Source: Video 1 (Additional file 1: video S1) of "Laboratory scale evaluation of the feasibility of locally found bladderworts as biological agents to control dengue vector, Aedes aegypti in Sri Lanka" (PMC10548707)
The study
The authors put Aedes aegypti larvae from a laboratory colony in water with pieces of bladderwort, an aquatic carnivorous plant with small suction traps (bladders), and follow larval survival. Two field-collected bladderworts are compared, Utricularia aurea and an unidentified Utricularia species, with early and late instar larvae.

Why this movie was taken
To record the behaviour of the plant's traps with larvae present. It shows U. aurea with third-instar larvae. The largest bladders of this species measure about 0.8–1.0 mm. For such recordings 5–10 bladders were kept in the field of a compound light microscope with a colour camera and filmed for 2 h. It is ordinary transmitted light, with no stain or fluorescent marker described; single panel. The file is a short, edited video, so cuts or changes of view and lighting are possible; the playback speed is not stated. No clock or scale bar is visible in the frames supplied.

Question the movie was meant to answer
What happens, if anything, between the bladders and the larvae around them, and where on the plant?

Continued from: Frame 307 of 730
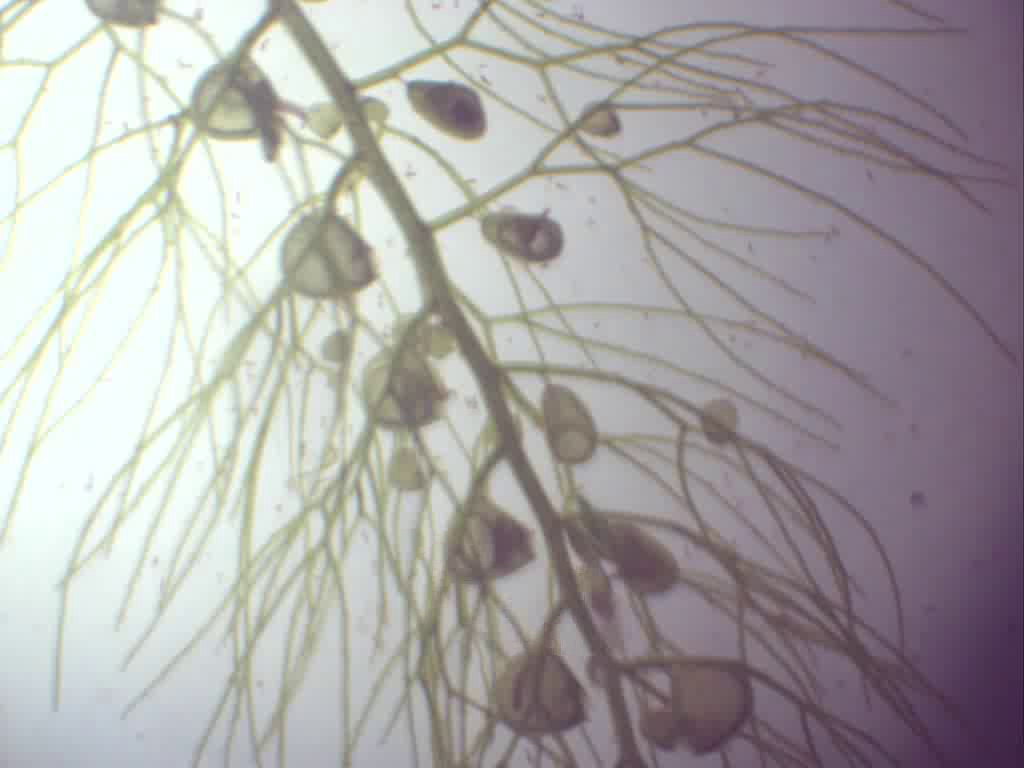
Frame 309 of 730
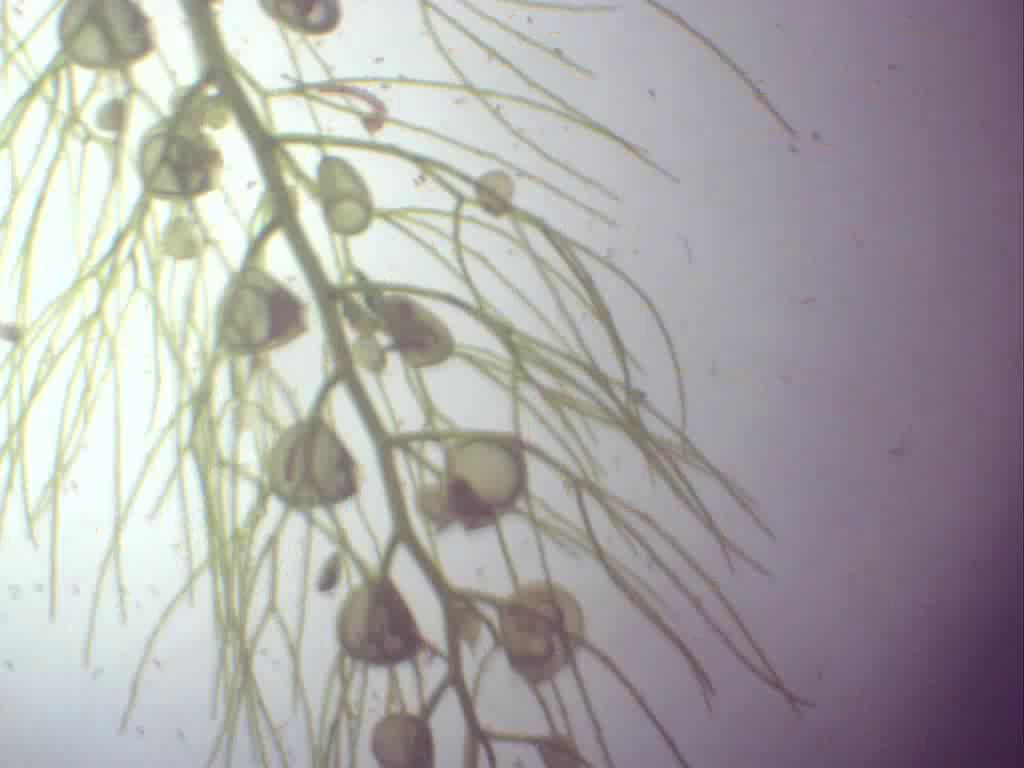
The marked trap still appears to hold its catch. The whole shoot has shifted together after a move of the slide or a cut, yet the dense mass remains in the trap's axis-facing part, with no body protruding. Digestion would be far slower than this and cannot be judged.

The small trap across the axis is pale and empty-looking again, which supports the earlier reading that a larva was only passing behind it. A curved larva with a rounded head now lies among the leaf segments above the ringed bladder, apparently free. It could be the same animal.

Farther along the axis, the large pale bladder shows a dark mass with a ragged edge at its lower, axis-facing margin. The trap had the same notched outline and a darker lower part in the previous view, where it lay in the poorly lit corner, so better lighting probably explains most of the difference. The mass could be older prey, pigment or the bristled mouth region, and there is no sign of a capture between the two views. Other traps newly in view are also dark, but their earlier state is unknown.

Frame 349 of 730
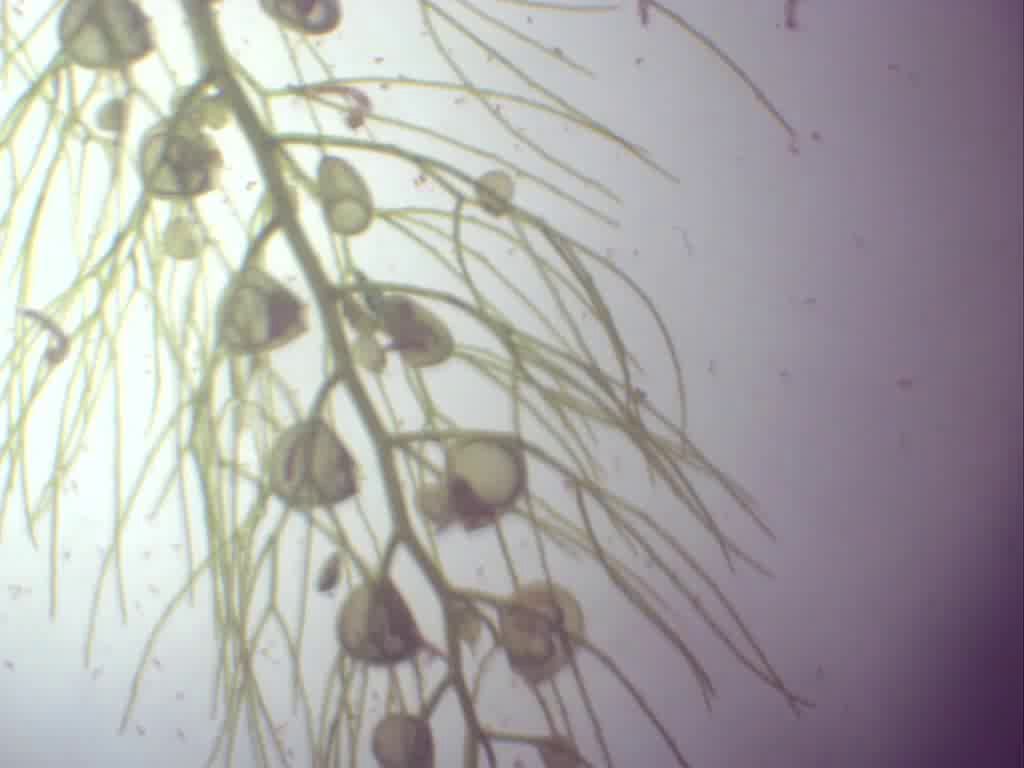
No new capture is visible; the larvae keep swimming while the trap contents stay put. In the marked trap the dense mass is unchanged, so the prey remains retained. The dark mass on the large pale bladder farther along the axis also keeps its shape and place, so it is not a free larva lying there; older contents, attached debris or the trap's own mouth region are likeliest.

Above the ringed bladder, the larva is alive: it arches and relaxes its body, yet stays beside the same leaf segment, probably browsing or resting. In open water, another travels head-first past the leaf tips, straight in each view. Mosquito larvae are known to glide by beating their mouth brushes, so a straight posture does not always mean rest, as I had assumed. Others bend and curl, and one ends among the outer leaf segments, touching no trap. Here prey encounters depend on the larvae's own wandering and browsing.

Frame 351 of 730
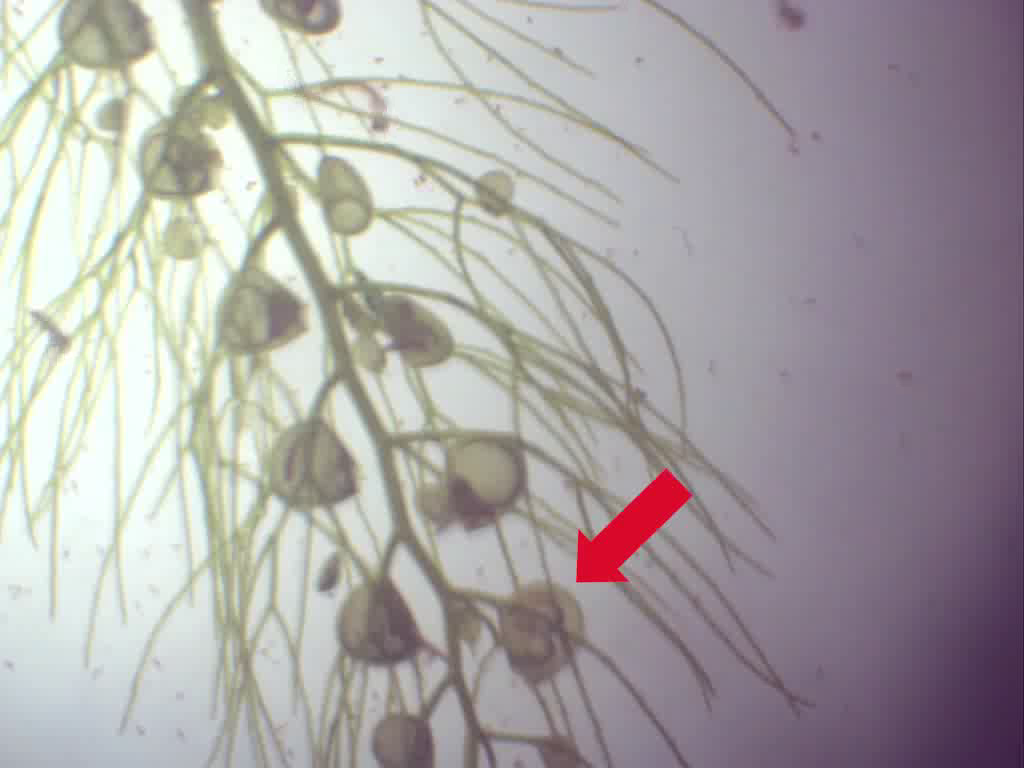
The authors now draw attention to a second trap, across the axis from the first and one place farther along than the large pale bladder with the dark margin. No capture happens there in this interval: its outline and contents stay the same, and no larva touches it from outside. Its axis-facing half already holds a mottled, curved darker band, which could be a larva folded inside from an earlier stroke, but leaf segments crossing the trap or old contents could look similar. The arrow might also mark a capture still to come.

The free larvae remain active. The one above the ringed bladder shifts its head along the leaf segment, as expected for browsing, and another among the leaves on the opposite side unbends from a hook to a nearly straight posture. The dense mass in the first marked trap does not move, so its prey remains retained, and the dark margin of the large pale bladder is unchanged.

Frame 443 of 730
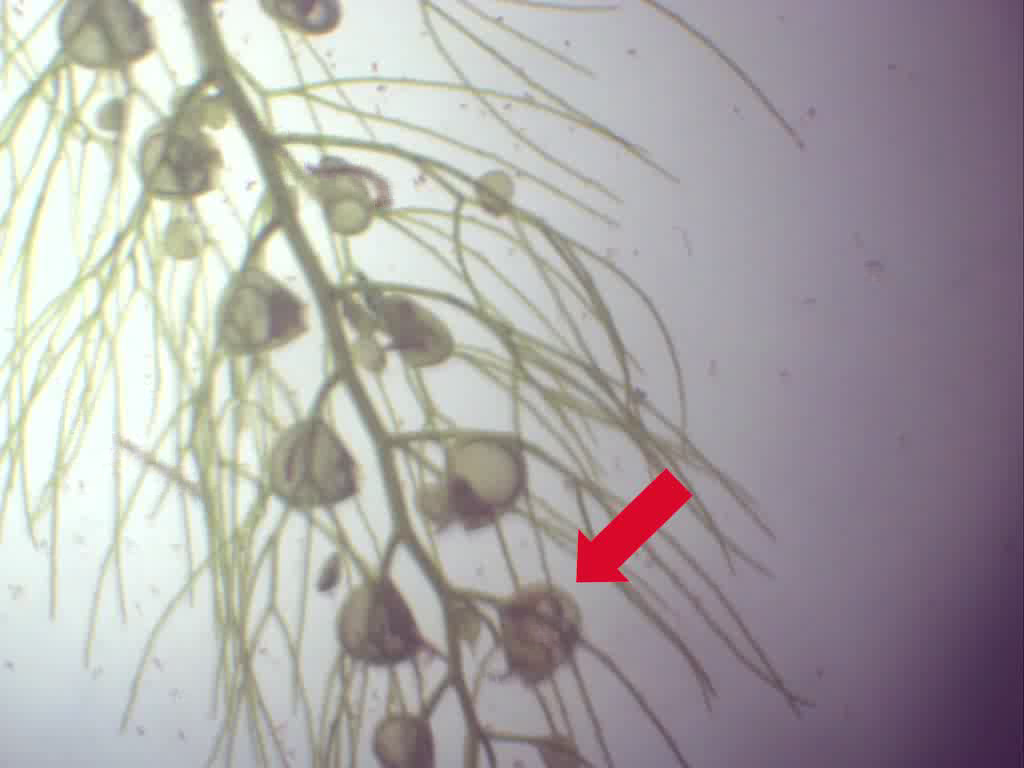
A larva has now been caught by the second marked trap. It comes up from below, curled beside the main axis, and stretches across to the trap with its head end on the lower, axis-facing side. It then lies bent beside the trap with its head end at the lower margin until about frame 425. By frame 427 the body outside is gone, and thick dark bands fill much of the trap, where they shift over the following frames. Loss of the whole body within two frames, with new contents in the trap, fits a suction stroke set off by a browsing larva; the stroke itself is not resolved. A fine projection with a dark tip appears at the lower margin at the same moment. It was not there before, so it is probably one end of the body still outside, though appendages of the trap moved by the stroke could look similar. The arrow therefore anticipated this encounter, and the earlier band was not good evidence of a previous catch.

The larva above the ringed bladder also comes down to it, rests its head beside the pale opening, then swings into an arch over the trap. It looks like a browsing larva that is not held, so close contact again does not ensure capture. The dense mass in the first marked trap stays put.

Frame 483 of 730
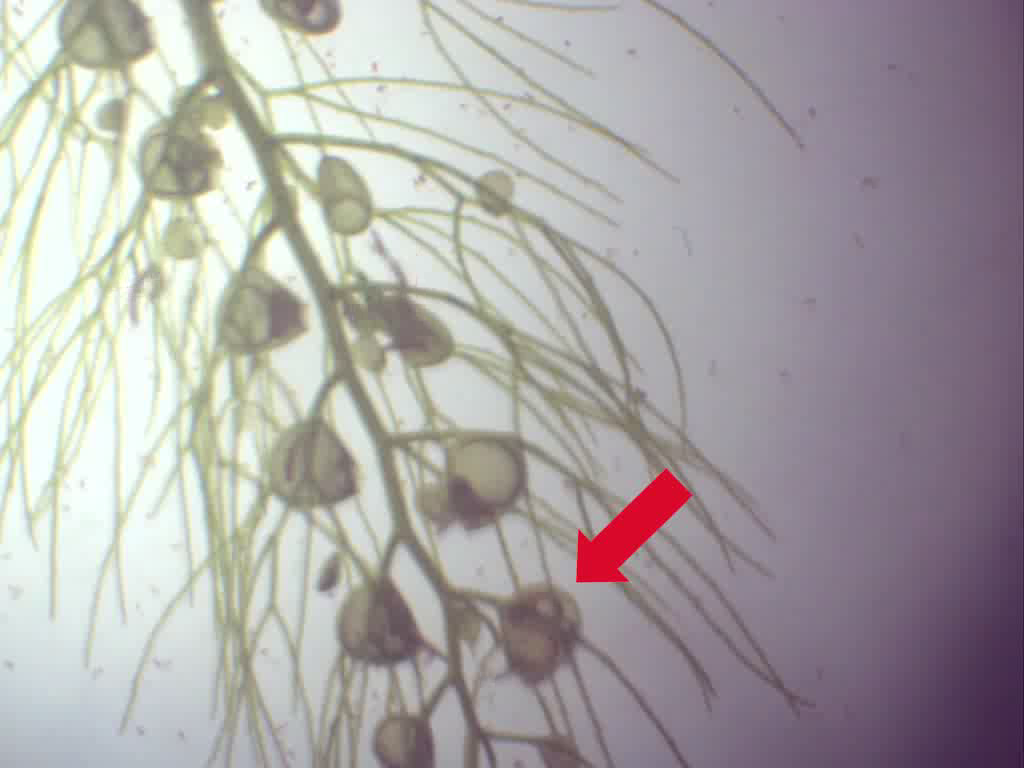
The second marked trap holds a larva that is probably still alive. The body has not reappeared outside, while the dark, folded bands within the bladder shift from view to view, opening and closing around a paler centre, and stay inside its outline. A larva lying over the trap should by now have crossed its edge, so a body flexing in the lumen fits better; the other traps' contents stay still over the same frames. The fine projection at the lower margin remains and shifts a little, as the tip of a body caught in the door might, but it could still be part of the trap.

The larva arched over the ringed bladder touches its head near the pale opening, then leaves along a leaf segment and reaches the next trap down the axis. There it folds, doubles up and unfolds across the leaf stalk that overlies the bladder, with a slender end, probably the tail, swinging through several angles. The place where its body crosses the stalk slides back and forth, so it is probably browsing and is not gripped.

Another larva touches the outer side of the first marked trap and swims off, while the dense mass inside remains.

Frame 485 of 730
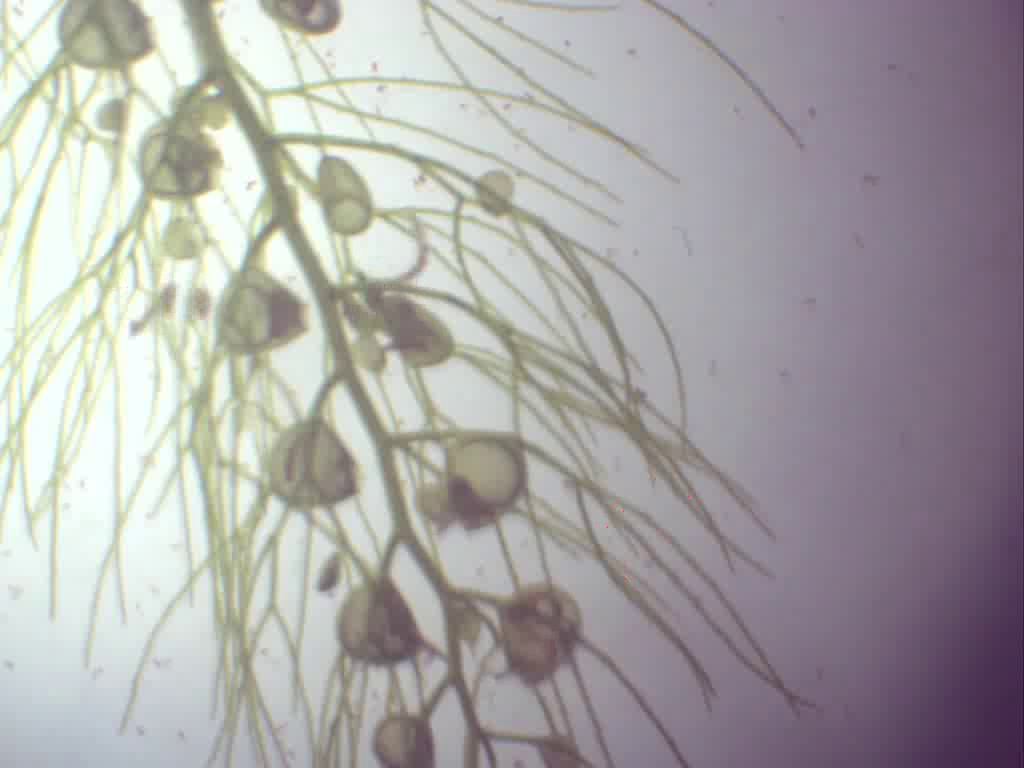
The larva at the trap just down the axis from the ringed bladder is alive and still browsing there. Its slender free end swings from nearly straight into a wide arc. Its body crosses the leaf stalk a little nearer the axis than before, with a darker end, probably the head, close to where the stalk meets the trap. An animal held by the door should pivot on one fixed point; this one keeps shifting its hold, which fits a larva working along the stalk and trap surface with its mouthparts.

The second marked trap still has its mottled mass, with the bands slightly rearranged inside an unchanged outline and no body outside, consistent with a retained, perhaps still moving larva. Another larva, partly hidden among the leaf segments, has shifted toward the outer side of the first marked trap without visible capture, while that trap's dense mass stays put.

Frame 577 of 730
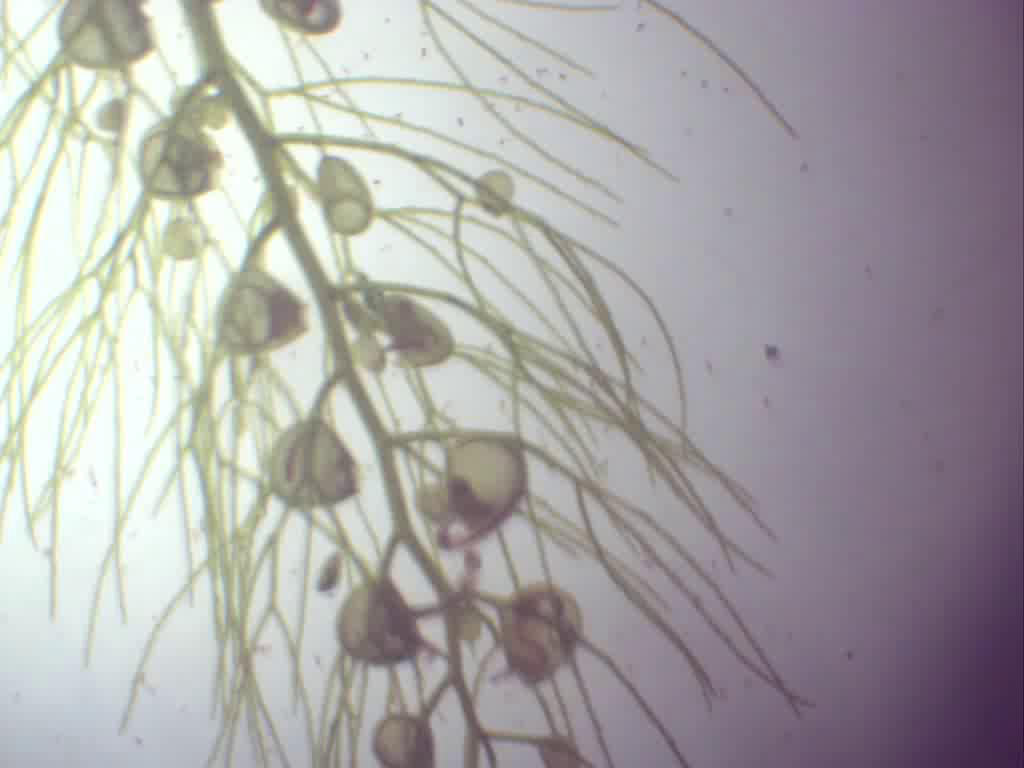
The larva beside the trap below the ringed bladder was not held: early on it draws its whole body clear and stretches at full length along the leaf stalk, its head end reaching toward the main axis. The footage then skips ahead at about frame 497. All the drifting particles change at once while the shoot stays in place, and that larva is gone without its departure being shown.

The large pale bladder, across the axis and one place before the second marked trap, changes across the same cut, so the speed of its change is unknown. The ragged lower, axis-facing margin is replaced by a smooth, narrow band that runs along the trap's lower edge and curls at its dark end around a clear round spot. This form then stays put. A larva gripped at the mouth, or lying dead against it, after an encounter that was not shown could look like this, the clear spot being water inside its bend. The trap may also have fired or turned on its stalk, and the spot might be a bubble.

In the second marked trap, dark bands rearrange within an unchanged outline, supporting a retained larva that is probably still flexing, though less than before. The first marked trap's mass is unchanged.

Another larva wanders down the axis, ending with its narrow end by a large bladder and its head end bending freely; so far this is contact, not capture.

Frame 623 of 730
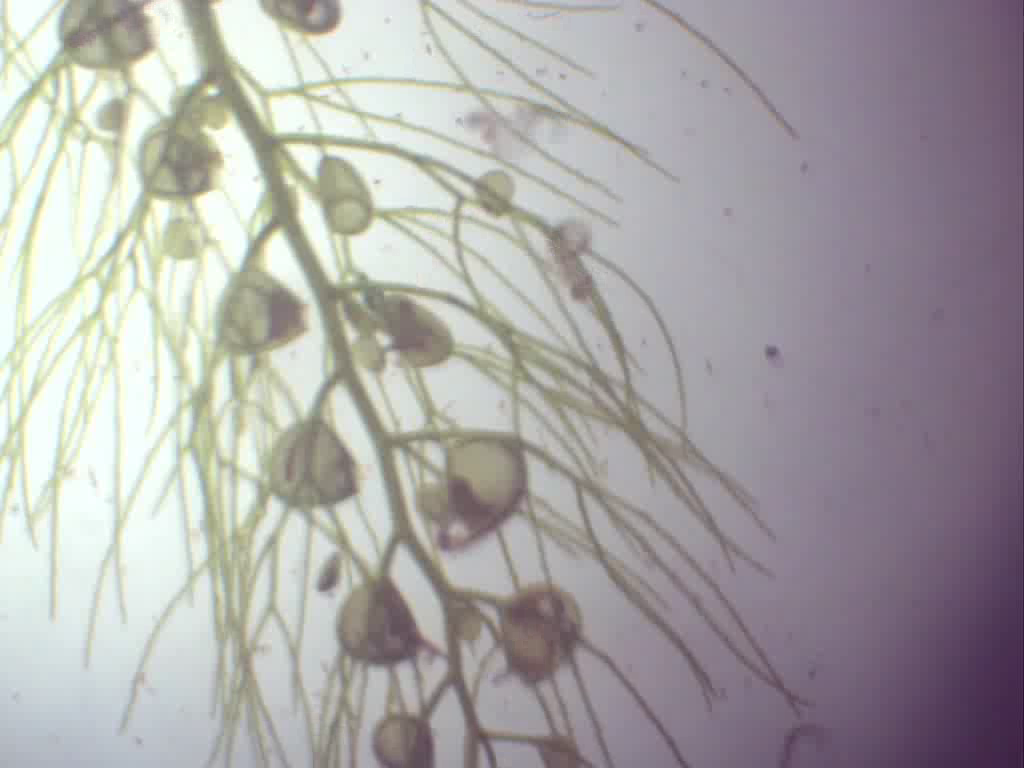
The free larvae keep foraging and swimming through the shoot, and the traps take no clear new prey. The larva that had its narrow end by a large bladder stretches beside the second marked trap, shortens or turns in the gap below the large pale bladder, and is then gone from there. It was therefore never held. Others coil, bend into an S or blur among the outer leaf segments, which fits flexing bouts between slower glides.

In the second marked trap, the dark bands regroup again into a broader mass within the same outline, so the captured larva is probably still moving. If so, suction confines prey without killing it at once; death would come later. The first marked trap's mass and the large pale bladder's dark band and clear spot stay fixed, which would suit inert contents or simply trap structure.

One larva reaches the uppermost bladder and ends as a dark band across it. This could be browsing or overlap; only failure to leave would suggest capture.

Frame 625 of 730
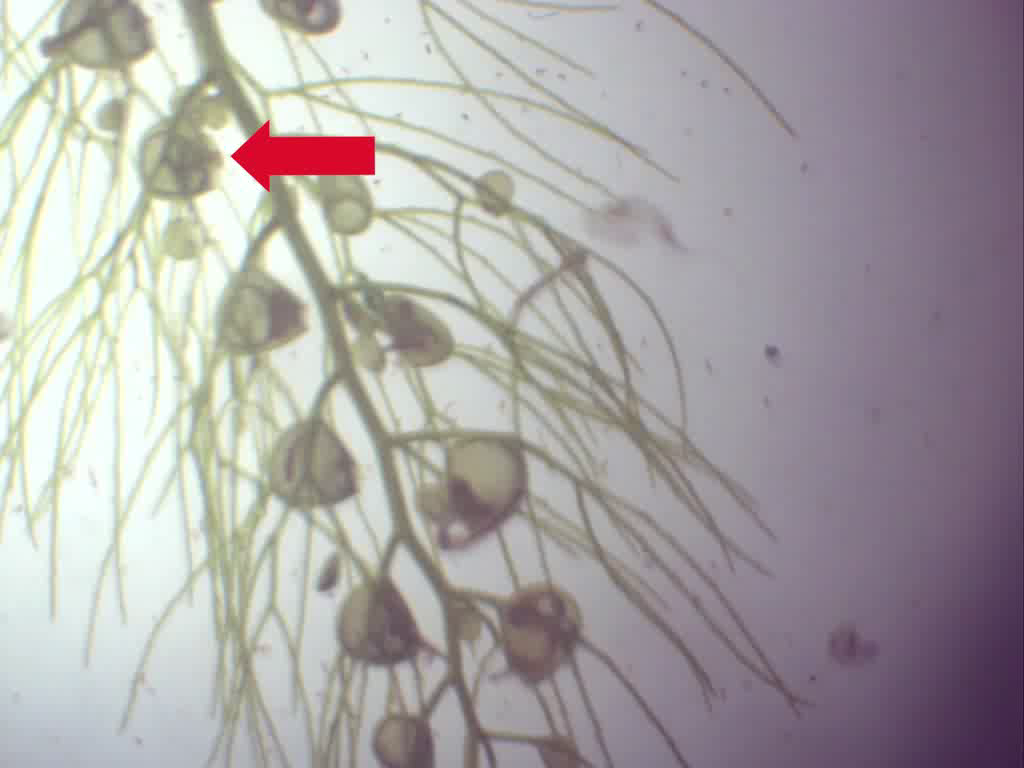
No new capture is visible, but attention moves to a third trap, on the same side of the axis as the first marked trap and one place up. It already held a mottled, folded dark mass on its axis-facing side, which hardly changes, and no larva touches it from outside. That could be a larva swallowed earlier, but this trap already looked darker there in an earlier shot, so old contents are possible, or the arrow may again anticipate an encounter. Contents that keep rearranging within a fixed outline would favour live prey.

At the uppermost bladder, one end of the larva now projects clearly beyond the trap's outer margin, so the animal is still moving and not wholly inside; it may be browsing or gripped. Out on a leaf segment, another larva swings from a compact posture to a slender one, probably browsing, while a blurred larva swims across the outer leaves. The first two marked traps keep their contents.

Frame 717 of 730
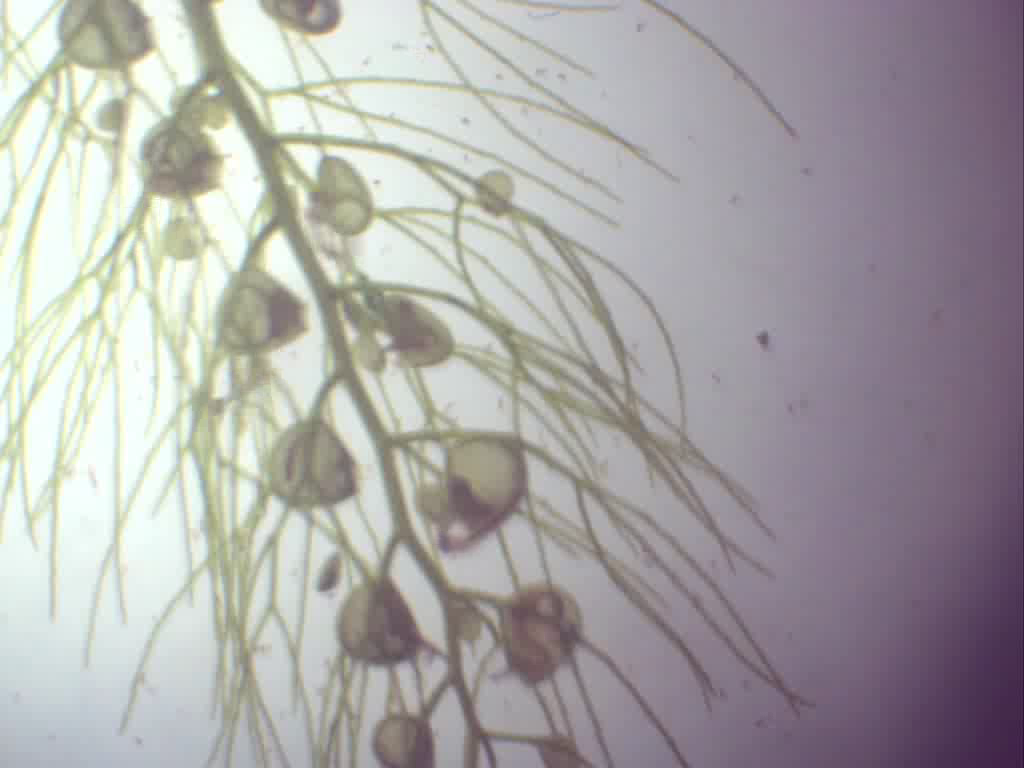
The third marked trap has captured a larva during this interval, so its arrow anticipated the catch. The larva arrives from the outer leaf segments while another is still at the uppermost bladder, so the two are different animals. From about frame 635 it crosses the trap's face and works its head end toward the bristled, axis-facing margin, where the mouth probably lies, while its slender tail projects from the outer side and swings through several angles. At frame 665 the whole body still lies across the trap. By frame 667 the tail is gone, and new dark folds fill the lower half and the outer part of the trap, which had been clearer. They persist to the end with only small rearrangements, as expected of prey folded in the lumen. The abrupt loss after long browsing at the mouth fits a suction stroke with a head-first entry, though the stroke itself is unresolved.

Another larva later touches the trap's outer side and leaves, while the contents stay. The animal at the uppermost bladder swims off uncaught.

In the second marked trap, the dark bands regroup again within the same outline, so that larva may still be flexing. The first trap's mass stays fixed. Other larvae pass the first marked trap and the ringed bladder, apparently free, so capture remains selective even where contacts are frequent.

